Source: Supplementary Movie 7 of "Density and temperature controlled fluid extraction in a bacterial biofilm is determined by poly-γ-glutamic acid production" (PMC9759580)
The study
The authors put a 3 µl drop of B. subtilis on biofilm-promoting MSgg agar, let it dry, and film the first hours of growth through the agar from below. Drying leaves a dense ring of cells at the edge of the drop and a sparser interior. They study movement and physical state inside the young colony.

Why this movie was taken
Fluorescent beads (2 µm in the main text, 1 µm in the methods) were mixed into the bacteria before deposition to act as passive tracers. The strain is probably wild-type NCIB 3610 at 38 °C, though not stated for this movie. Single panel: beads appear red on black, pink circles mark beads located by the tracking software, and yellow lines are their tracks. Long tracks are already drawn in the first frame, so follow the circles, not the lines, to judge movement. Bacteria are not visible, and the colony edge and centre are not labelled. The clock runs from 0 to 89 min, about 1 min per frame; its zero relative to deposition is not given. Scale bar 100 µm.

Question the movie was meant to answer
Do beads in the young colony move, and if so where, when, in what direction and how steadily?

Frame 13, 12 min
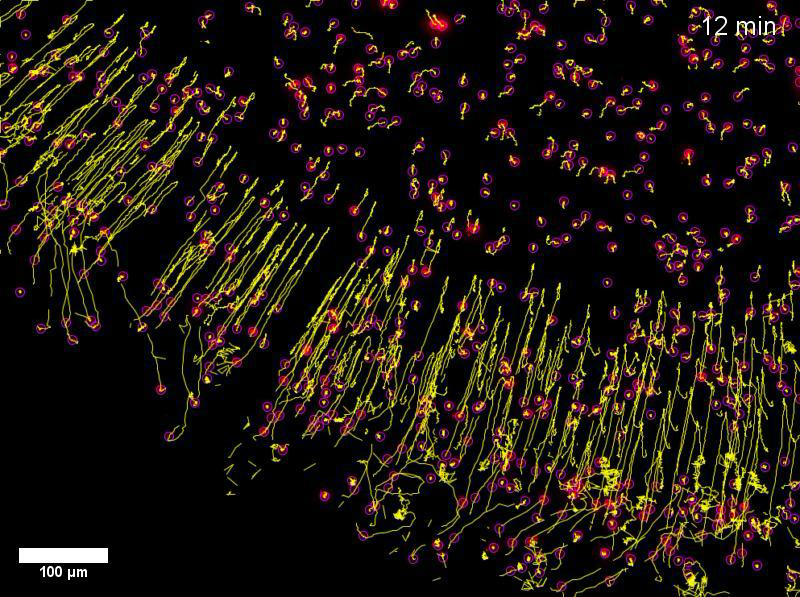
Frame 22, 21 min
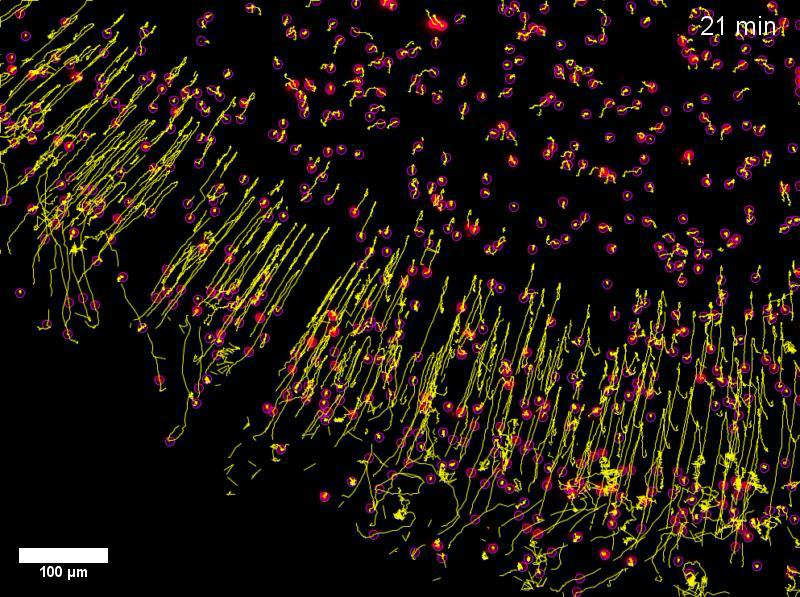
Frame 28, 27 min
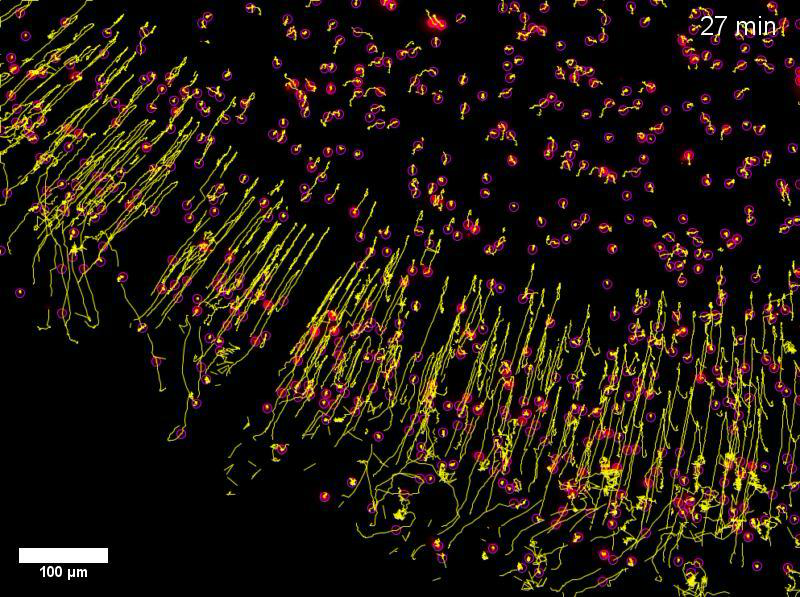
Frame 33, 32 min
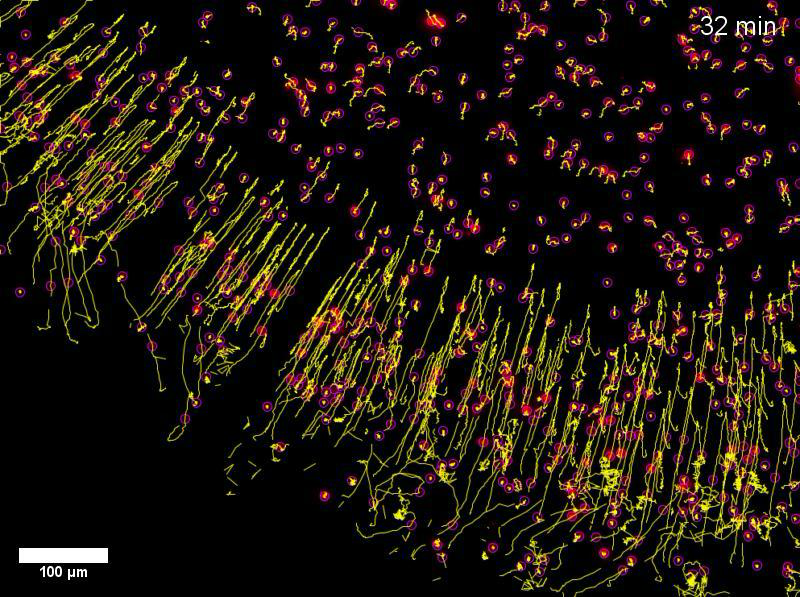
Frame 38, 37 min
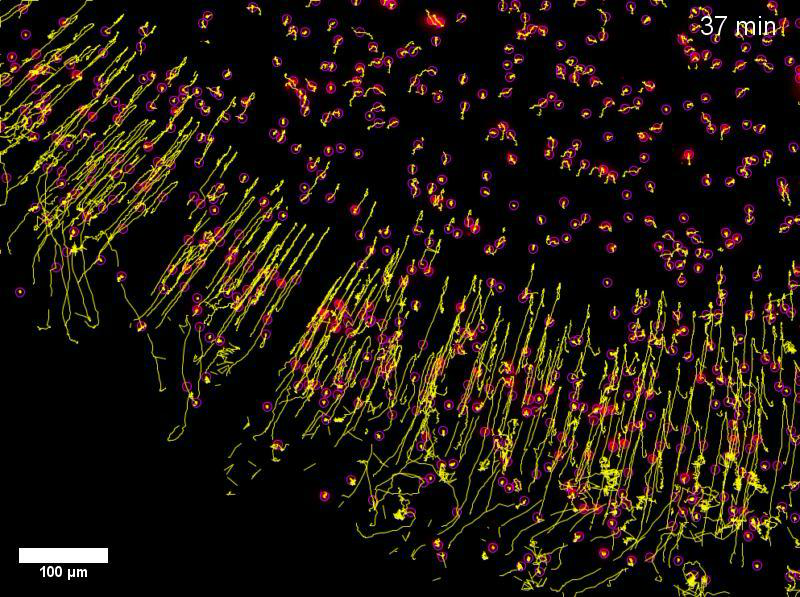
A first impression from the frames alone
Inward bead transport behaves like a mobile band that switches on at the edge, moves inward, then switches off from the edge. Frames: outer-rim beads creep inward by 12 min, travel steadily to about 47 min, and slow to near 1 µm/min by 70 min. A minority of inner-rim beads start only at about 57-62 min. By 82 min, outer-rim travellers barely move while the innermost still creep, and no collective return follows. Direction follows the local rim normal over the whole visible arc. Established: outward growth of a packed colony should not carry beads inward past fixed neighbours. Inference: a transient band of mobility crosses the rim, for example fluid entering at the edge (osmotic or surface-tension driven) followed by relaxation or stiffening behind it. The order of starting and stopping says more than the drift itself, because a global drive that simply rises and falls would act at all depths together.

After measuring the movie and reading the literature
Beads start in sequence but slow together
In one film of a young Bacillus subtilis colony, beads start moving inward one depth after another, as expected from the fluid front the authors already report, but where it can be measured they later slow at about the same time rather than stopping first at the edge.

A drop of Bacillus subtilis dries into a dense ring around a sparser middle. Beads mixed into the colony show how its material moves over 89 minutes. Missing tests first: there is no second bead movie, no bead movie of a mutant and no cell-free drop, so repetition and cause cannot be tested here.

The first half of the finding holds. All 75 track pieces that went far ran inward. They did not start together: 35 onsets could be dated, at about 15 min for beads 100-150 µm from the edge, 35 min at 200-250 µm and 57 min beyond 300 µm. The line of onset advances at about 3.75 µm/min (31 onsets). It is clear on the left of the picture and noisier on the right. Beads in the outermost 100 µm were mostly moving already at time zero. Fixed beads rule out drift.

The second half is not supported. Beads near the edge do stop earlier in the raw data (59 stops), but a bead that stops early has also travelled less. I therefore asked, minute by minute, which moving beads stop. Of 51 stops, 48 came after 50 min, and depth made no significant difference; the estimate leans slightly toward edge-first but is what a common stop would give in simulation, and far from a stop wave of up to 15 µm/min. A narrower test, 18 of 21 beads reaching half speed at about 66 min, agrees. In the outer 100 µm no mobile beads remain after 40 min, so nothing can be said there.

The paper already explains the onset. It reports a fluid front leaving the dense ring and moving inward, links it to the polymer PGA, and uses this movie to say beads are pushed inward. Movie 1 shows that front in another colony at 2.5-3.3 µm/min; in the sinR mutant, where the paper finds fluid highly restricted, I see no such front. The surfactin version is unlikely, because that mutant keeps the pause in growth that marks fluid entry.

Two small points are not in the paper. Bead speed, called constant there, rises to about 2.4 µm/min and falls. And the front runs ahead of the beads (3.75 against 2.3 µm/min), which suggests, as an inference, that it invades the mass more than it pushes it. What ends the motion is open. These are refinements of a published result, from one movie.

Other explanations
1. Mobile band switched off from the edge (first reader), about 12%. For: raw rho 0.65; slow beads at 150-200 µm (6 tracks); hazard sign negative. Against: hazard CI -0.84 to +0.11 excludes the simulated values for stop waves up to 15 µm/min (about -2 or stronger). Not excluded: a much faster wave, or edge-first stopping in the outer 100 µm, where no mobile beads remain.
2. One global drive rising and falling at all depths, about 3%. For: the slowing fits. Against: ordered onset, rho 0.85.
3. Common slowing because the front halts and supply behind it ends; the preferred version of the slowing, about 45%. For: the front's reach (about 350 µm) and slowing nearly coincide. Against: beads were already slowing while onsets still advanced at about 4 µm/min after 43 min.
4. Authors' motility-arrest front running outward, about 8%. Against: no inner-first order of stopping; arrest is labelled at 368 min in Movie 6.
5. Surfactin surface-tension flow, about 5%. Against: srfAA keeps the plateau; beads were not filmed in that mutant.
6. Drift, tracking or drawing artefact, <2%: 90 fixed beads move less than 1 µm.
7. Drying flow without cells, about 2%: filmed ~200 min after deposition (caption), following a 10 min drying. A cell-free bead drop was not filmed, so this control is missing.

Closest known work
PMC9759580 (opened; the source): nearest. Same inward fluid front, same beads, same cause of onset. Left as new: only the onset-by-depth timing, front faster than beads, non-constant speed and the lack of depth order in stopping.
PMC4613199 (passages opened): beads in a B. subtilis swarm film; cites Wilking et al. for inward flow at the edge from a polymer gradient. Same direction, but a swarm and no onset front.
PMC13524836 (passages opened): γ-PGA swells and acts as a fluid invading a more viscous medium in microfluidic biofilms, pushing motile cells outward. Same polymer, opposite direction, no tracers.
PMC9486643 (passages opened): NCIB 3610 colony expansion attributed to division rather than fluid swelling; no inward front in the passages read.
PMC6491038 (abstract only): two-phase model of fluid uptake; not tested here.

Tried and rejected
Raw stop time against depth (rho 0.65): supports the first reader but is confounded with distance travelled. Half-speed time alone: it left out beads that stopped before 50 min and spans little depth, so the hazard test of a check replaced it as the main test. Jitter and unlinked-detection maps, meant to show whether the outer zone stays fluid: inconclusive. First linking was too fragmented and was redone.

